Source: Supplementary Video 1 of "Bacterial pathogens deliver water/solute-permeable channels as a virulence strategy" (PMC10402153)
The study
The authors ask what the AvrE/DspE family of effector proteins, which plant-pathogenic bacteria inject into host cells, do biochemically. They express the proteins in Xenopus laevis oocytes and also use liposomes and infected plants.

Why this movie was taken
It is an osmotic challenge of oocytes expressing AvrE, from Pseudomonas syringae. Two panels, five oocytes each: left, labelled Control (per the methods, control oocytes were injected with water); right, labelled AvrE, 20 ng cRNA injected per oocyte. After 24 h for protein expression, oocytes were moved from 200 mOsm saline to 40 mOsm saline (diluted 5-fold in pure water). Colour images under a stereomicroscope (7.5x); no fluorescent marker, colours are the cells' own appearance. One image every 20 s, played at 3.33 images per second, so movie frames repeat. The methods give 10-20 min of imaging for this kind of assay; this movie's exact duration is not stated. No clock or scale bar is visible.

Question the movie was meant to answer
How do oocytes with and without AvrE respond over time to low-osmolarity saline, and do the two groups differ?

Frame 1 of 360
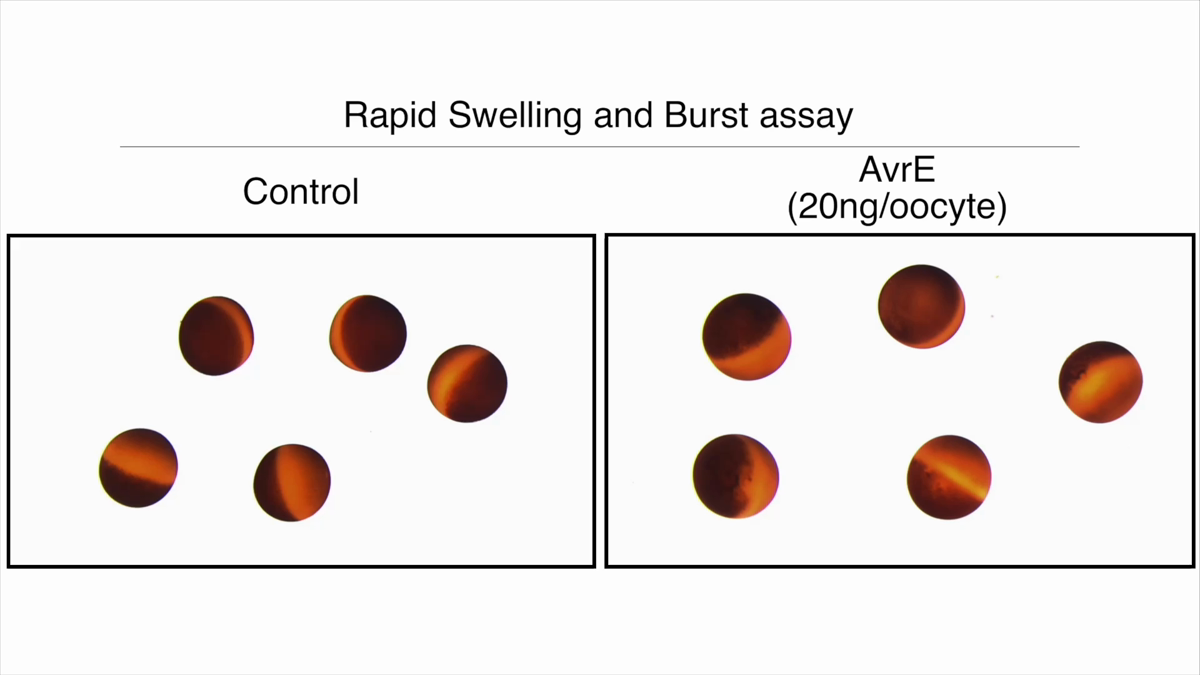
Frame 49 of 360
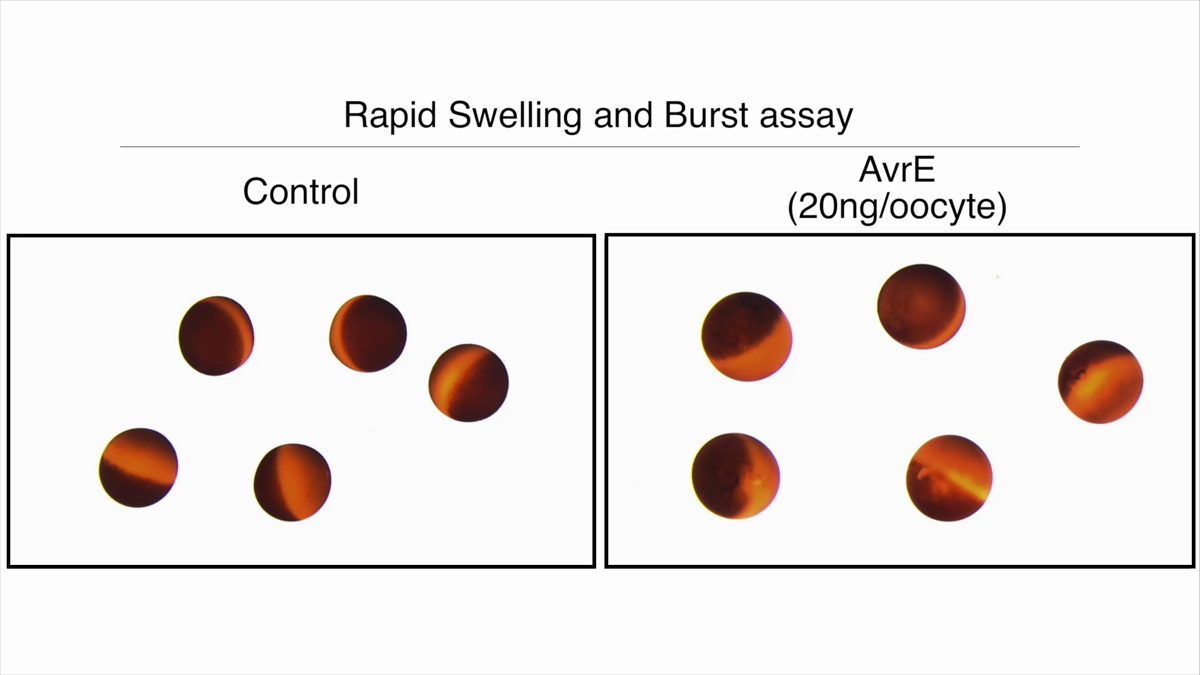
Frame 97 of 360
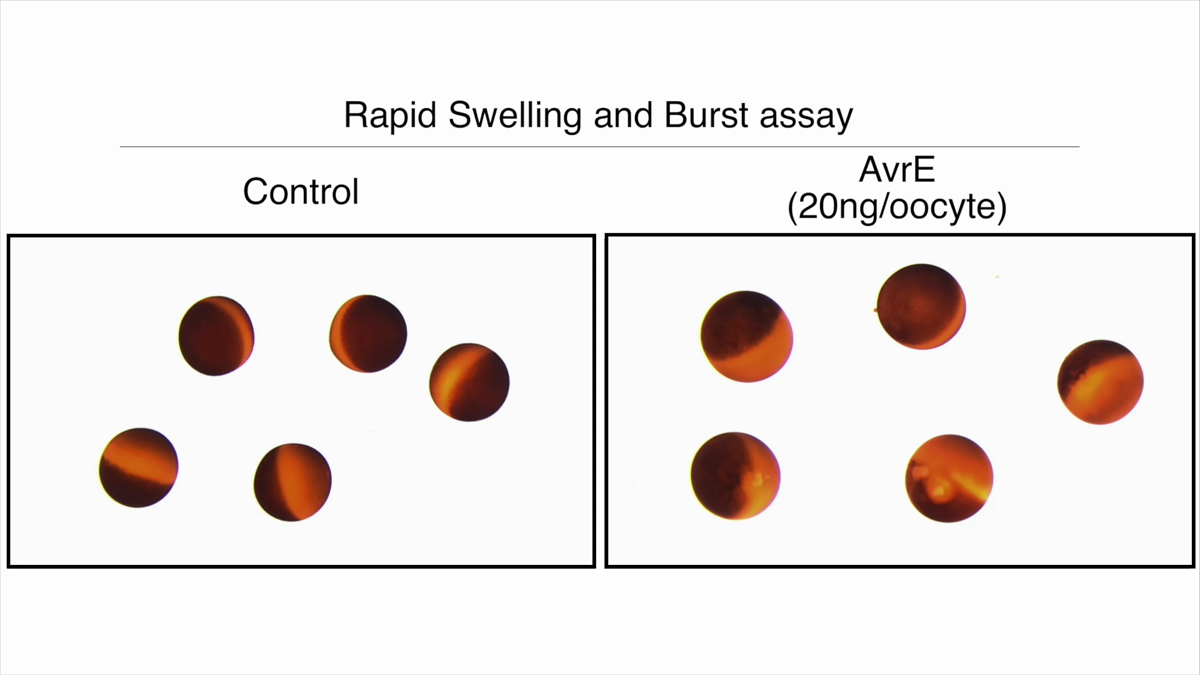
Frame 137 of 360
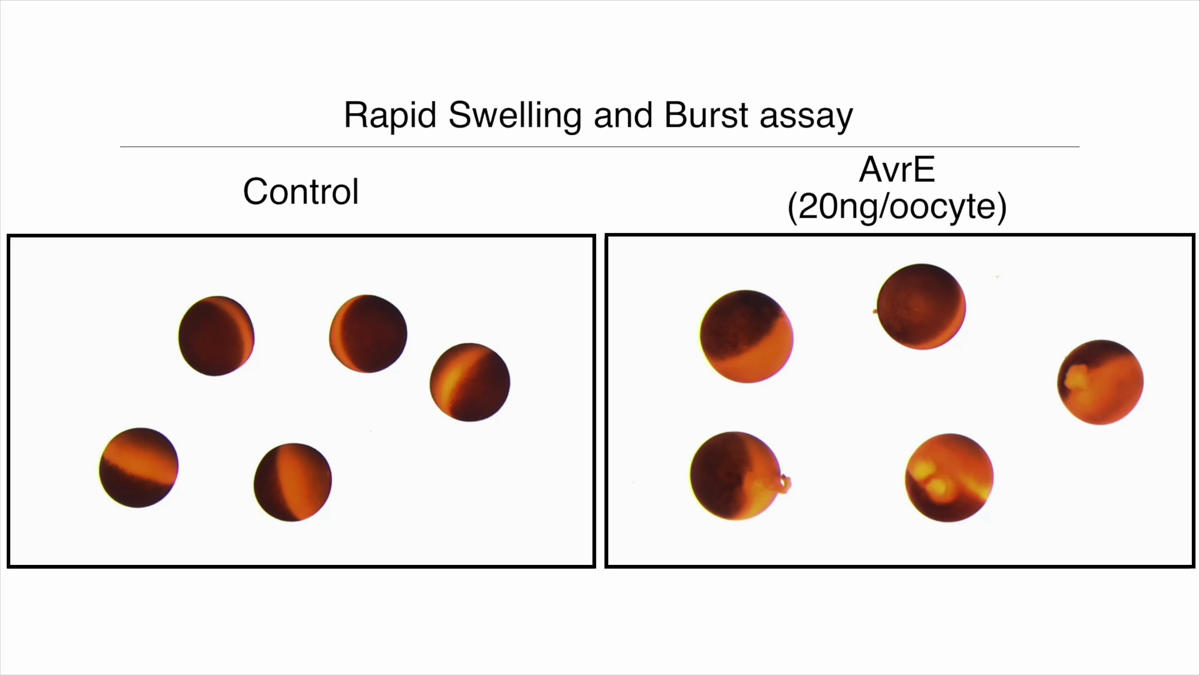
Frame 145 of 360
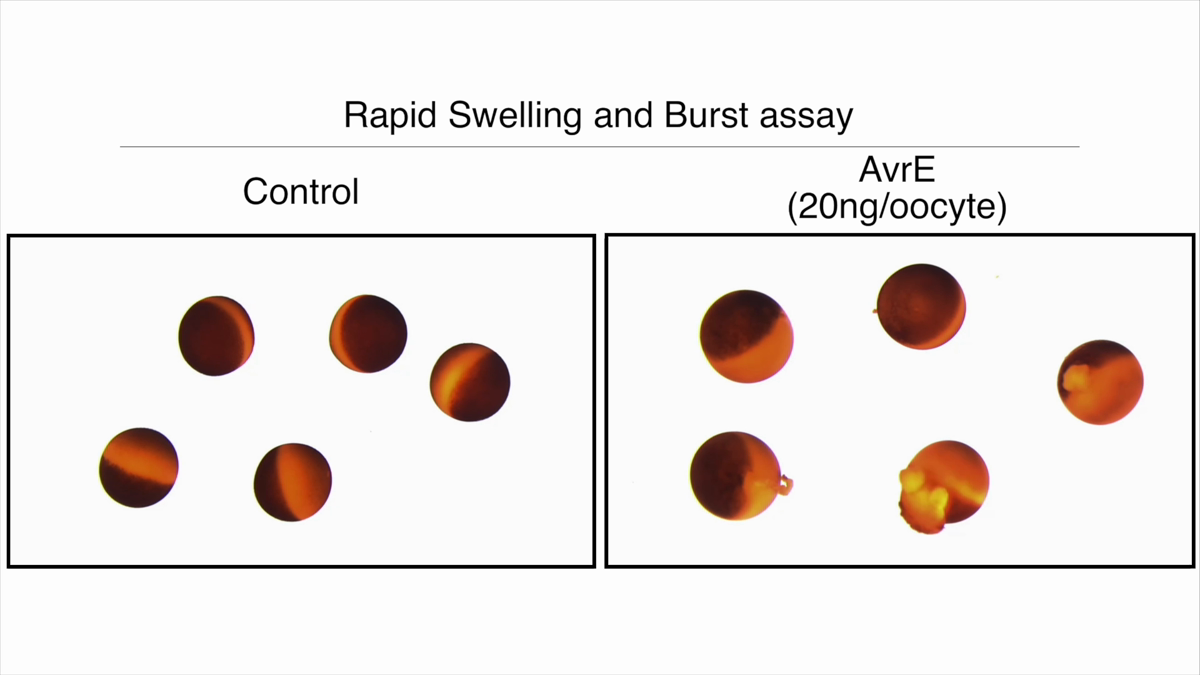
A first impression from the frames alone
AvrE oocytes take up water several times faster than controls from the first images. Seen: in the first 2 min AvrE cells widen by about 2% and controls by 0.2-0.4%. The difference is present before any large visible opening, so it is not just a result of bursting. Established: the swelling rate under a given osmotic drop reports water permeability and effective internal solute. Inference: AvrE probably raises water permeability, either as a channel-like protein or by changing the oocyte membrane. Extra internal solute or injection-site leaks remain alternatives.

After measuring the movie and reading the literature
AvrE makes frog eggs swell faster, as reported
In one movie, 5 of 5 frog eggs given AvrE RNA took up water faster than all 5 control eggs, on average six to seven times faster and before any large rupture; the source paper already plots this and explains it by a water-permeable pore.

A frog oocyte in dilute saline swells as water enters. Because its own water permeability is low, this is a standard test for proteins that pass water (established knowledge). The first reader noted that AvrE cells widen by about 2% in two minutes and controls by 0.2-0.4%, before large openings.

The difference is real: 5 of 5 AvrE cells swell faster than 5 of 5 controls, in one movie. Diameter rises 1.5-2.35% against 0.22-0.37% in two minutes, or 3.07 against 0.48% per minute in volume. Two edge methods and two channels put the ratio between 6.1 and 7.2, and the slowest AvrE cell is about four times the fastest control. The gap is present in the first 20 seconds. Frame and background are steady.

No large rupture precedes it, but 'no opening' is too strong. Two of five AvrE cells show small beads within two minutes. Three of five show none through frame 47 and still swell at 2.8-3.7% per minute. A hidden leak cannot be excluded. The AvrE rate falls with time in 5 of 5 cells, and one stalls; its slowing began before its visible speck, so it does not settle the leak question.

The other movie, of the homologue DspE, agrees in direction for 5 of 5 cells but at about two-fold, and some of its cells already extrude in the first frame. Its controls swell 2.4 times faster than these. The size of the ratio is therefore not general.

The cause is untested here. Hyperosmotic shrinkage, an unrelated protein, an AvrE mutant and AvrE water flux in liposomes were not found in the paper. Raised water permeability is still the best inference: solute alone would need about six times the gradient, and baseline swelling is about a hundred times slower (inference). An AvrE pore is supported by currents and dye entry and PAMAM block of baseline swelling. It is supported less by inactive DspE mutants, which do not reach the surface. A non-specific membrane effect remains possible.

The finding is not new. The paper describes it, cites this video, plots it every 20 seconds in Fig. 2d with P = 0.001, and interprets it as a water-permeable channel; the Nature version repeats it. Only per-cell rates are added, so interest is low.

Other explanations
(a) Extra internal solute as main cause, 0.05. For: baseline swelling at 200 mOsm, 1.30-fold larger start. Against: at equal permeability a six-fold rate needs about six times the assumed 160 mOsm gradient; baseline swelling is only about 300 nL in 24 h, about 0.2 nL/min against about 30 nL/min here for an assumed 1 microlitre cell (inference).
(b) Wound leak as main cause, 0.04. For: 2 of 5 cells show beads within 2 min, and the later ruptures are mainly at the injection site (caption). Against: 3 of 5 show none through frame 47 and still swell 2.8-3.7 %/min. Unseen leaks, on the hidden side, cannot be excluded. The stalled top cell is not evidence either way, since its slowing began before the speck was visible.
(c) Non-specific membrane change or an endogenous channel, 0.12. Not excluded: no unrelated-protein control, and the inactive DspE mutants do not reach the surface. Against: PAMAM effect on AvrE; niflumic acid and fipronil do not reduce DspE currents, though AvrE was not shown there.
(d) Different start time, dish or batch: affects size of the ratio. Control rates differ 2.4-fold between movies (0.48, 1.15 %/min); against the faster controls AvrE is still 2.7 times faster.
(e) Measurement artefact, under 0.02: two channels and two edge methods agree; panel frame and background constant.
Percentages for (a)-(c) overlap.

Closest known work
Nearest: PMC10402153 (opened, source preprint) - same experiment, result and interpretation; it gives nL, not a percentage rate or Pf.
PMC10511319 (opened by passages; Nature 2023 version): same claim, Fig. 2d and Supplementary Video 1.
PMC13332306 (opened by passages; Paramecium aquaporin in oocytes): similar assay, more than four times control water permeability, about 15% of cells rupturing within 7.5 min; different protein.
PMC7339978 (opened by passages; AQP7, GlpF): similar assay plus hyperosmotic shrinkage, which I did not find in the AvrE paper; different proteins.
Left as new: only per-cell percentage rates for this movie.

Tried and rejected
Repeated frames: one sample per 8-frame image. First threshold mask cut the top AvrE cell and missed two Video 2 cells; replaced by checks. First circle fit ratios 9.6 and 41 rejected, one control mistracked; repeat fit fixed it. Green-channel area in Video 2 rejected: lost a control's edge. My earlier wording that the top AvrE cell slows 'as a speck emerges' is withdrawn: slowing started first. My earlier use of DspE mutants as clean evidence for the pore is weakened: they are not at the surface. Zoom, drift or background change rejected.

